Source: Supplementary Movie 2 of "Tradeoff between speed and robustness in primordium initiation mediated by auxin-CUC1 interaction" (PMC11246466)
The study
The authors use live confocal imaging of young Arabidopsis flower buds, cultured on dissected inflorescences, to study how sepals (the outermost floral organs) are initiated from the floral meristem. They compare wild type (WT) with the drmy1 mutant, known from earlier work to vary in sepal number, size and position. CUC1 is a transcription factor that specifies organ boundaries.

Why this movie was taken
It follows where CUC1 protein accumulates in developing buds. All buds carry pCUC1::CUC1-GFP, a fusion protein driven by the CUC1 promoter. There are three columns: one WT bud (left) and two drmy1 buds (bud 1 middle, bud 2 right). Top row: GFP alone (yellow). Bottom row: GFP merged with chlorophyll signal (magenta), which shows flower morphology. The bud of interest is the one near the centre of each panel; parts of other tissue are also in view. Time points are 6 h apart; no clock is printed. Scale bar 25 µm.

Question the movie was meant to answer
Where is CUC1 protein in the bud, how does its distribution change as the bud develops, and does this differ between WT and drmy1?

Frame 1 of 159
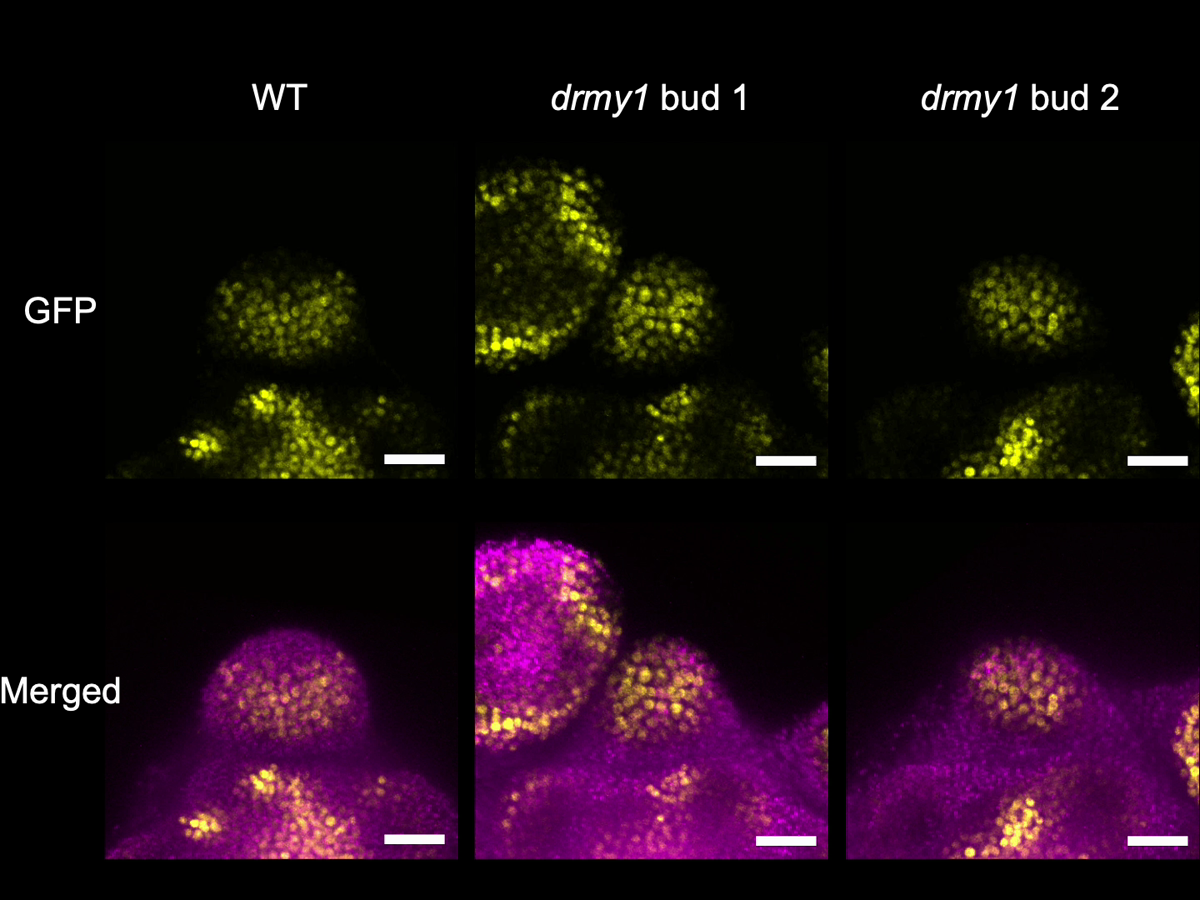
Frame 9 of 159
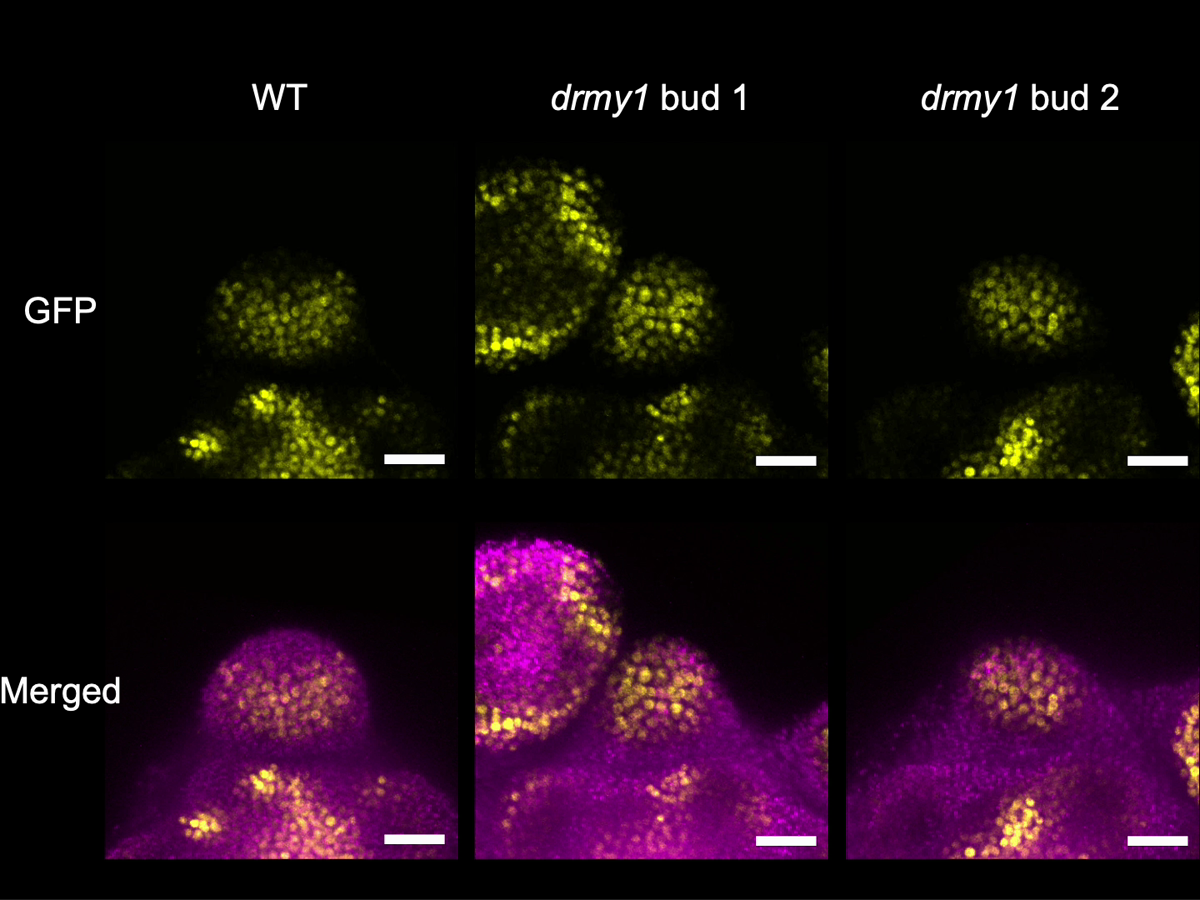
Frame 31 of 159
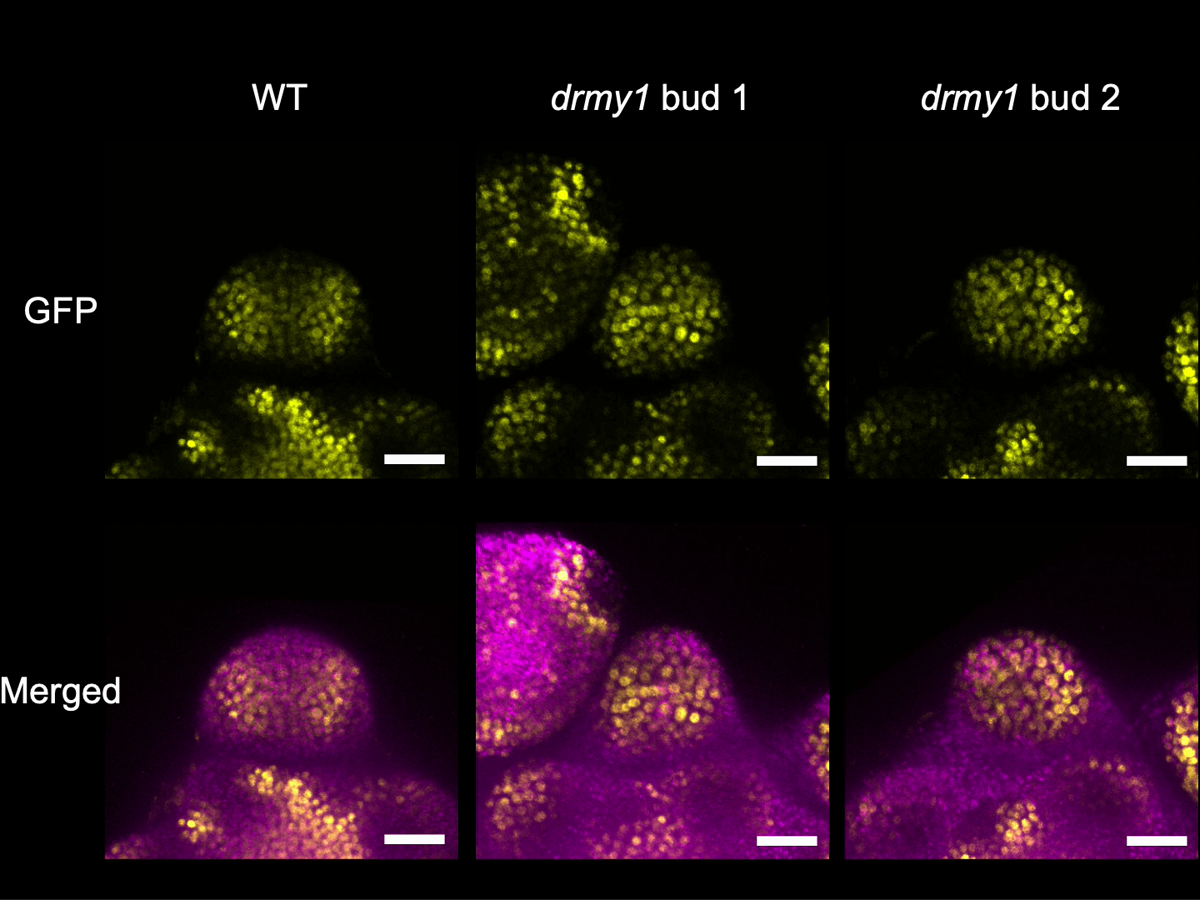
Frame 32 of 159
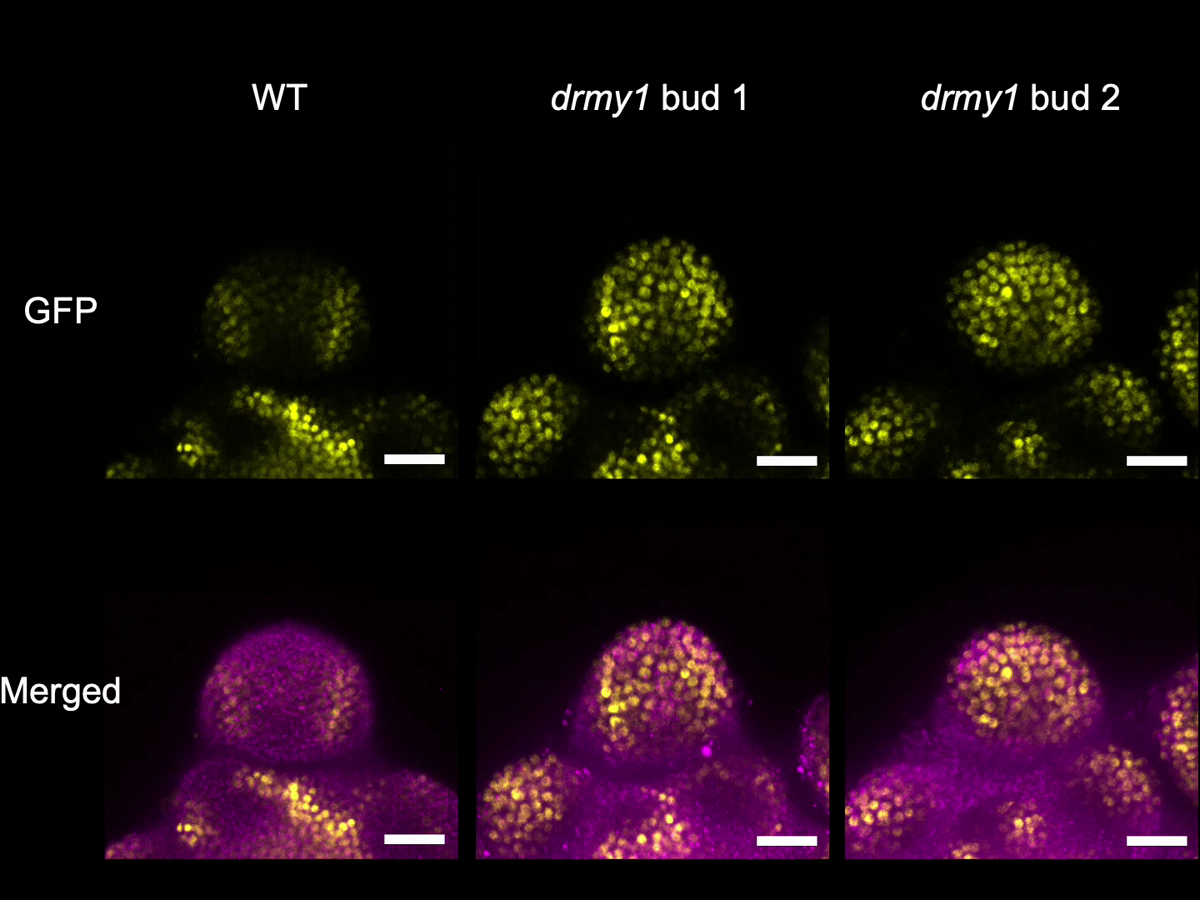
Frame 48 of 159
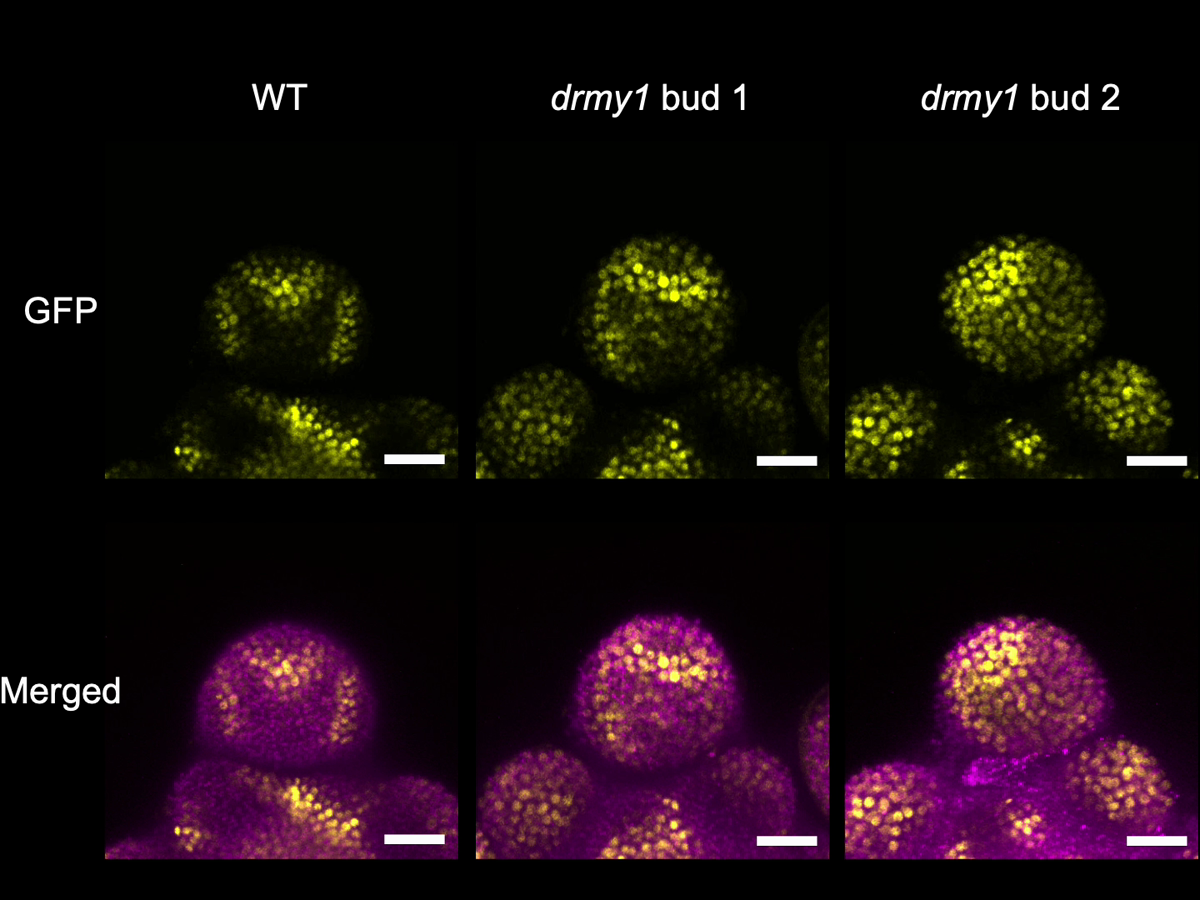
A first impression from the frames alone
WT central cells lose, regain and again lose CUC1 before sepals bulge. Seen: CUC1 starts broad, nearly disappears from the centre by 12 h, returns by 24 h as a bridge joining the outer and inner bands, then fades from 30 h. Simple refinement from broad to narrow does not predict this rebound. Established: CUC1 protein level depends on transcription, miR164 and turnover. Inference: there may be two regulatory phases. An early floral-meristem pool, perhaps inherited from the boundary domain where the bud arose, is erased, and a second programme then draws the sepal boundaries. The bridge could be the two new bands overlapping across a dome still too small to separate them. Only one WT bud shows this, and focus or tilt could contribute, although the outer side gains CUC1 from 12 to 18 h and two lateral pockets stay dark at 24 h.

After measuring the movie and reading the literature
Boundary protein fades then returns in bud centre
In one normal flower bud followed from an early stage, a protein that marks borders between organs faded from the bud's centre, came back brighter as a bridge across it, and cleared again before the sepals grew; a second normal bud shows the dark-to-bridge step.

The key missing tests: no second wild-type series covers the broad phase, there is no constitutive nuclear marker, and nothing here tests cause.

In the wild-type bud (1 of 1 filmed early enough), CUC1 protein does not simply narrow to thin boundaries. It is broad at 0 h, nearly gone from the centre at 12 h, brighter than before at 24 h, and fading from 30 h. Mean central signal runs 61, 41, 19, 65, 95, 56, 38. About ten central nuclei are detected each time, with medians 102, 62, 26, 111, 155, 78, 45. Moving the region does not remove the dip.

One measurement limits this. Lateral nuclei also dim at 12 h (86 to 56), so part of the low is bud-wide. Relative to them the centre still falls 3.4-fold and recovers, and between 0 and 6 h it falls while they rise. Chlorophyll and bud width stay steady, which argues against a focus shift.

A second wild-type bud, in Supplementary Fig. 2a, goes from dim all over to the same bridge with dark side pockets within 12 h. So dark-to-bridge is seen in 2 of 2 wild-type buds shown. Fig. 1f, captioned as representative of five, displays dim centre, bridge and clearing; the other buds are not shown.

The first reader's ideas need changes. The bridge is not just two bands overlapping: at 18 h there is a single patch while the inner side is dark. An early pool inherited from the boundary is a guess; stage 1 CUC1 is shown at the bud's sides.

Two contrasts remain leads. The one wild-type promoter-reporter bud makes a ring without a bridge, but line, stage and reporter stability differ, and another promoter image has weak central signal. Neither of two drmy1 buds reaches a near-blank centre, but bud 2 dips mildly and rises.

Cause is untested. STM returns to the floral meristem at stage 2 and activates CUC1 in shoot work; auxin maxima precede strong CUC1. These fit a second phase but do not show it.

The nearest paper is the source, which pictures most of the sequence; the passages read do not describe it. What is left as new is the early broad phase, its loss and the measured rebound. Key atlas and miR164 papers were out of reach.

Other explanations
1. Focus, tilt, gain or display artefact as main cause: about 0.1. For: projections, no nuclear reference, and lateral nuclei dim too at 12 h. Against: steady chlorophyll and width, same central nuclei detectable, dip survives division by lateral nuclei, second bud.

2. Bud-wide low in CUC1 or recovery after dissection: about 0.15. For: lateral dimming at 12 h; second bud dim all over at 0 h; falls early in culture. Against: from 0 to 6 h the centre falls as lateral nuclei rise; inflorescence tissue declines but does not rebound.

3. Two sepal-boundary bands overlapping on a small dome: about 0.15. For: the centre clears as the bands separate. Against: at 18 h centre 65 with inner side 11.

4. Post-transcriptional control (miR164, turnover, movement) makes the bridge: about 0.25, not exclusive of the best explanation. For: promoter reporter centre/outer 0.17 at 18 and 24 h against 1.38 and 0.89 for protein. Against: different lines and buds, heterozygous stable VENUS, promoter movie may start after the early phase, its centre rises slowly 5 to 41 over 0-54 h, and a peer review image of the promoter reporter has weak signal across the centre at an early stage. Not tested.

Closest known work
PMC11246466 (source; opened): nearest. Same data; pictures show dim, bridge and clearing without describing them. Left as new: the early broad phase and its loss before that dim state, the measured fall and rebound, and the patch preceding the inner band.
PMC4071828 (opened, passages): STM, CLV3 and WUS return to the floral meristem at stage 2. Similar place and stage; no CUC1 series in passages read.
PMC5992597 (opened, passages): STM activates CUC1 and regulates miR164c; shoot meristem.
PMC4012194 (opened, passages): CUC1/CUC2 and miR164 in the gynoecium; later stage.
PMC10753784 (opened, passages): review of floral atlases naming CUC1-3; no dip or rebound in passages read.
PMC3264561, PMC5608315 (search hits, not opened): auxin model of floral meristem; HWS control of CUC1/2.
The atlas paper behind that review and the older miR164 reporter papers were not read, so absence from print is insecure.

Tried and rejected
Region placement: rejected by shifted discs. Saturation: 0% at the dip. Splice or repeats: only ten held time points. Focus and gain: disfavoured, not excluded. My first version called lateral bands steady by comparing 0 with 12 h; from 6 to 12 h they dim, so that claim is withdrawn. The first width measure (main movie, about 110 µm) took in neighbouring tissue and was replaced by; promoter-movie widths use a different threshold, so stage matching is loose. drmy1 centres, hand-placed discs, 0-36 h: bud 1 84, 77, 53, 39, 46, 43, 21; bud 2 72, 59, 65, 71, 92, 37, 23. Bud 2 thus dips by 18% and rises above its start, which weakens any wild-type-only claim.

